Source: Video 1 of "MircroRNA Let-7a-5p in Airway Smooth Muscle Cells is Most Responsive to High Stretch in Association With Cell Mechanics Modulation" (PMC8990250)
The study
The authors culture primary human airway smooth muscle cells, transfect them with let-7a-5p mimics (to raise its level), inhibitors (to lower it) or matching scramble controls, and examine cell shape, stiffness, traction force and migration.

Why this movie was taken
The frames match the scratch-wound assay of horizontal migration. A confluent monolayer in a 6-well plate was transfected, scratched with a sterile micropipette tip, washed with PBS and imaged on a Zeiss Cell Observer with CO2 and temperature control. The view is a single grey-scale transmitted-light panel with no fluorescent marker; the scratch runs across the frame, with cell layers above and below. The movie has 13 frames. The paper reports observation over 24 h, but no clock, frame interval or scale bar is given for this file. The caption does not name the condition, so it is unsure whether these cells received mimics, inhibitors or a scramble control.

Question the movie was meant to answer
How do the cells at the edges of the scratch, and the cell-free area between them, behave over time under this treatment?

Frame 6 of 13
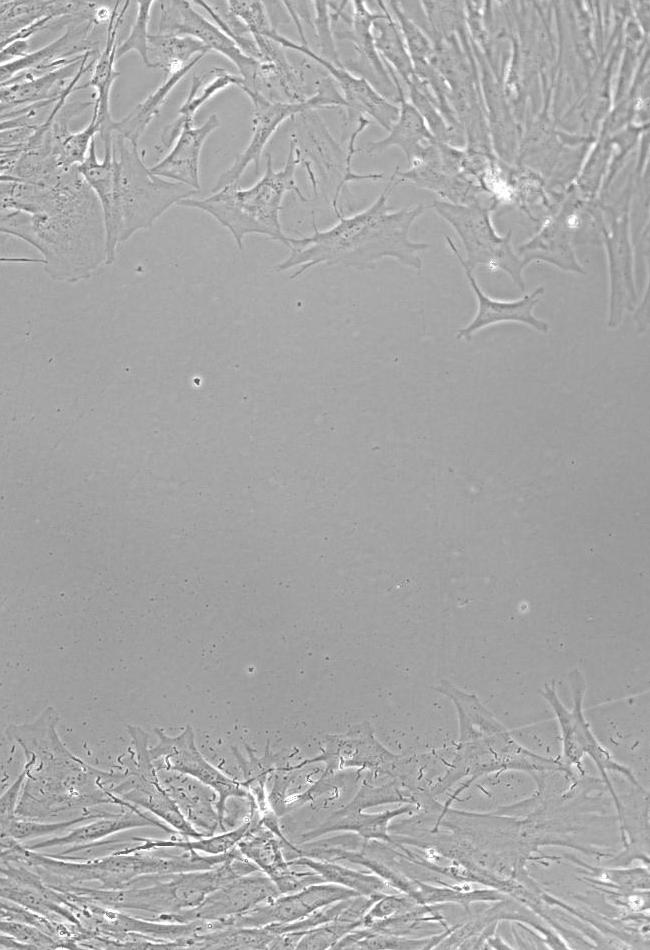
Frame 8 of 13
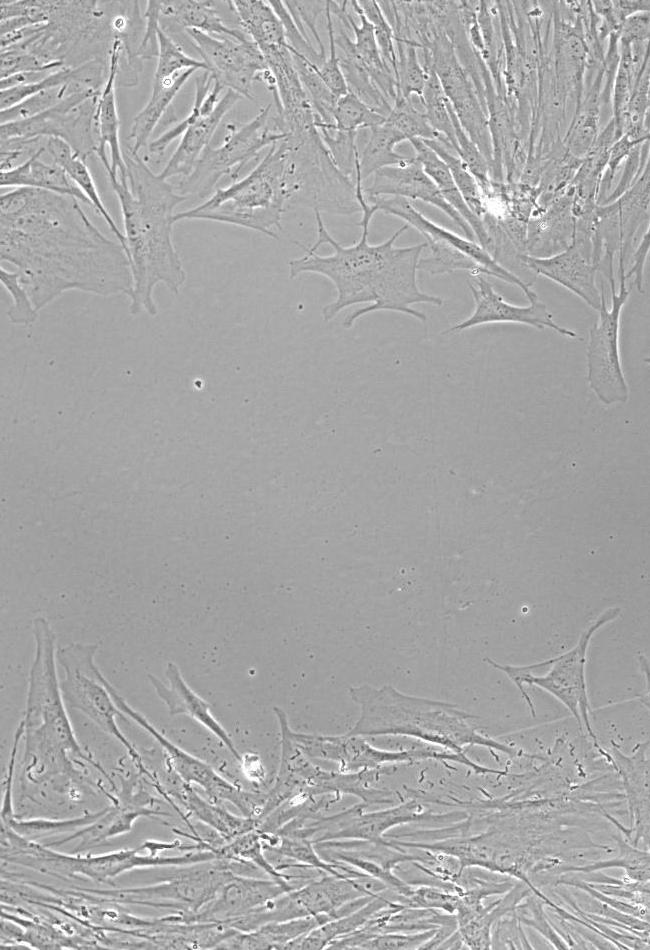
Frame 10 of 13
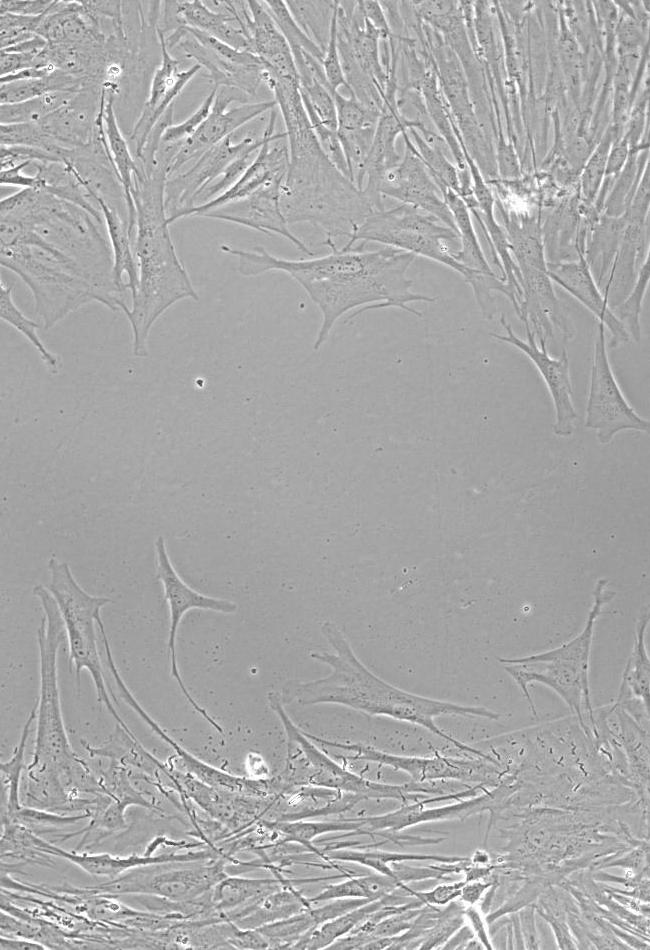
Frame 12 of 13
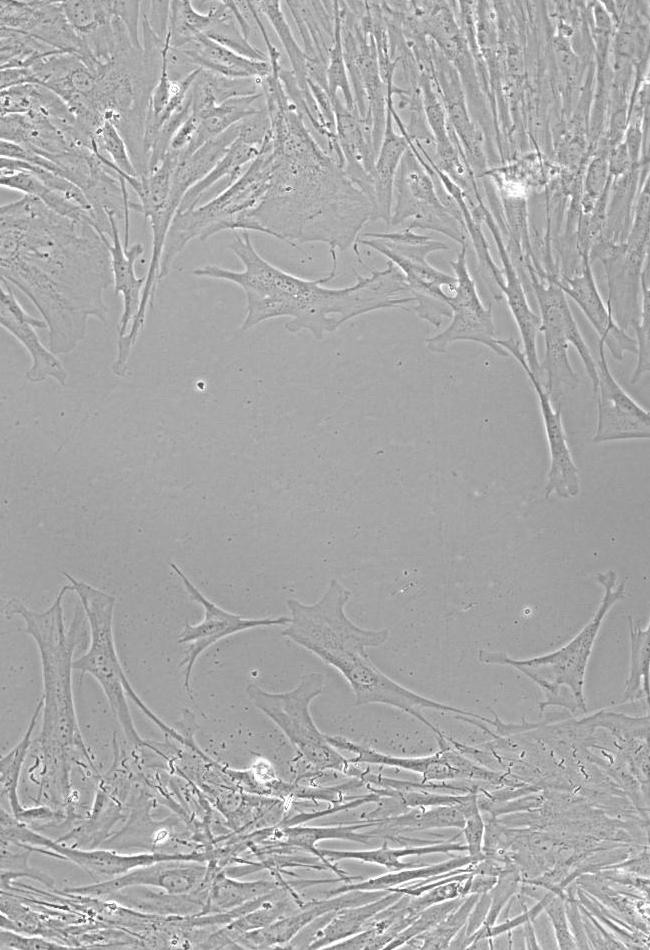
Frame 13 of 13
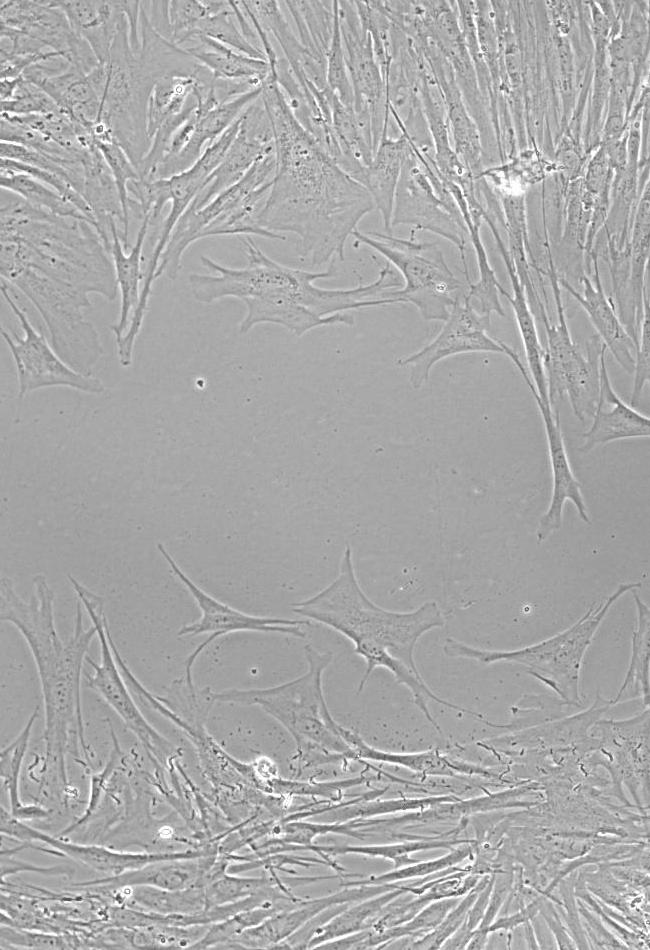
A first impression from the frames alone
The layer tears at the focus of a radial cell pattern, then reseals. The notes treat the recoil at frame 10 as a local accident. The frames suggest it has a structural site: by frames 8-9 the cells there already fan out radially, unlike the parallel layer to their left. At frame 10 a thick, phase-bright wedge and bare ground appear close to the centre of that fan. By frames 11-12 the hole is mostly covered and the radial pattern remains. In other aligned cell sheets, orientation defects concentrate contractile stress. My inference is that an aster-like defect focused myosin tension on one cell until its adhesions failed. Injury, or rounding for division, is still possible.

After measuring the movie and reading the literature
Brief one-cell gap in a muscle-cell sheet
In one frame of one movie a cell in the sheet shrinks and a small bare patch opens beside it, then refills by the next frame; one similar patch opens in a second movie far from any alignment defect, so local retraction of a cell, with or without division, explains it better than tearing at a stress focus.

What cannot be tested here comes first: there is no force measurement, no nuclear marker, and only two usable events, so neither stress at a defect nor cell division can be shown.

What is seen is clear. Behind the lower wound margin, a broad triangular cell at frame 9 becomes a narrow bright wedge at frame 10, and a smooth bare patch lies above it; at frame 11 the patch is gone. The patch is found at three fixed thresholds, at 548-804 px, and is covered in the three frames before and after. Drift does not explain it.

Cells below do fan out, around a lasting comet-like half-integer defect rather than a full aster. The hole is not at its centre. It lies 75-95 px from the nearest such defect, and 17-57% of the layer is nearer. One measurement leans the other way: the contracted wedge itself is among the nearest 0-9% of the layer. At two of three smoothing scales the frame-9 defect beside it is half of a pair spanning the wedge cell, so the cell may draw its own defect; at the coarsest scale it stands alone.

Across four movies, two one-frame holes survive all thresholds: this one and Video 2 frame 9, which lies in a parallel array about 205 px from any defect. So 1 of 2 events has a contracted cell near a defect, and 0 of 2 holes are at one. A defect is not required; whether it raises the odds is untested. Video 4 is a weak negative because the reference empty zone fills with cells. Two looser candidates in this movie lie near defects but appear at one threshold only.

Why the cell shrank is open. Two compact bodies beside each hole suggest division, about 45%. Against it, none of three clearer two-body cells in Video 2 gave a one-frame hole, and one of them turned into a debris-like cluster. The wedge is angular and its two bodies are unlike. Plain contraction and respreading is about equally likely. Some mesenchymal-like cells divide without rounding, so shape alone does not decide.

The source paper reports only wound closure and migration distance for this assay; its Supplementary Figure S5 was not supplied. The nearest paper opened models holes at defect pairs in low-friction epithelial sheets and predicts none at high friction. Myoblasts pile up at such defects instead. What remains is two brief one-cell gaps in smooth-muscle sheets, of low interest.

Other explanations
1) Non-mitotic contraction or tail retraction, then respreading: about 40%. For: angular wedge with long tail; thin lamella already in the hole at frame 10; 0 of 3 two-body cells in Video 2 gave such a hole. Against: two new compact bodies.
2) Defect-focused stress tears the layer: about 8%. For: the bright wedge is among the nearest 0-9% of the layer to a +1/2 defect. Against: hole offset 75-95 px; Video 2 hole about 205 px away; the defect persists to frame 13 with no second robust hole; no force data.
3) Death or injury with a shed fragment: about 6%. For: the small dark ball, and a debris-like fate of one Video 2 cell. Against: no debris pile; site covered at the next frame.
4) Focus, drift or splice artefact: about 1%.

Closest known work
Nearest: PMC13469578 (opened by keyword), a model of spontaneous holes, some short-lived, at pairs of +1/2 defects, citing MDCK experiments on soft gels. Same: defect-linked holes that can heal. Differs: epithelial sheets, low substrate friction; it predicts no holes at high friction. Left as new: only that two brief one-cell gaps occur in smooth-muscle sheets, with no shown defect link.
PMC10019763 (opened by keyword): C2C12 myoblasts accumulate at stationary +1/2 defects and form crisscross bilayers; the vertical cell crossing the bundle in frames 11-12 resembles this; accumulation rather than rupture in the passages read.
PMC10372565 (opened by keyword): fibroblast division and density at imposed +1/-1 defects; not holes.
PMC7619237 (opened by keyword): mitosis without rounding in endothelial and other mesenchymal-like cells; shows a non-round dividing cell is possible; it also notes 2D human endothelial cells do round.
PMC7614879 (abstract only): retraction fibres and respreading at mitotic exit.

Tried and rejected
Drift and repeats: rejected. First hole search gave many hits near free edges, in Video 4, and in Video 2 frame 12; one of the latter, (598,220), met the covered-bare-covered rule but looks like a contrast or focus change and vanishes under a fixed threshold. Fixed-threshold rerun: 2 holes survive all three thresholds; the others appear at one threshold only, including two in the main movie at the loosest setting that lie 21 and 42 px from a defect (nearest 3% and 13%), which lean towards the defect reading but are not robust. The transient-brightness search mixes crawling cells with contracted ones, so it was used only to find candidates. Lineage tracking not possible at this interval. Three searches found no direct smooth-muscle precedent.

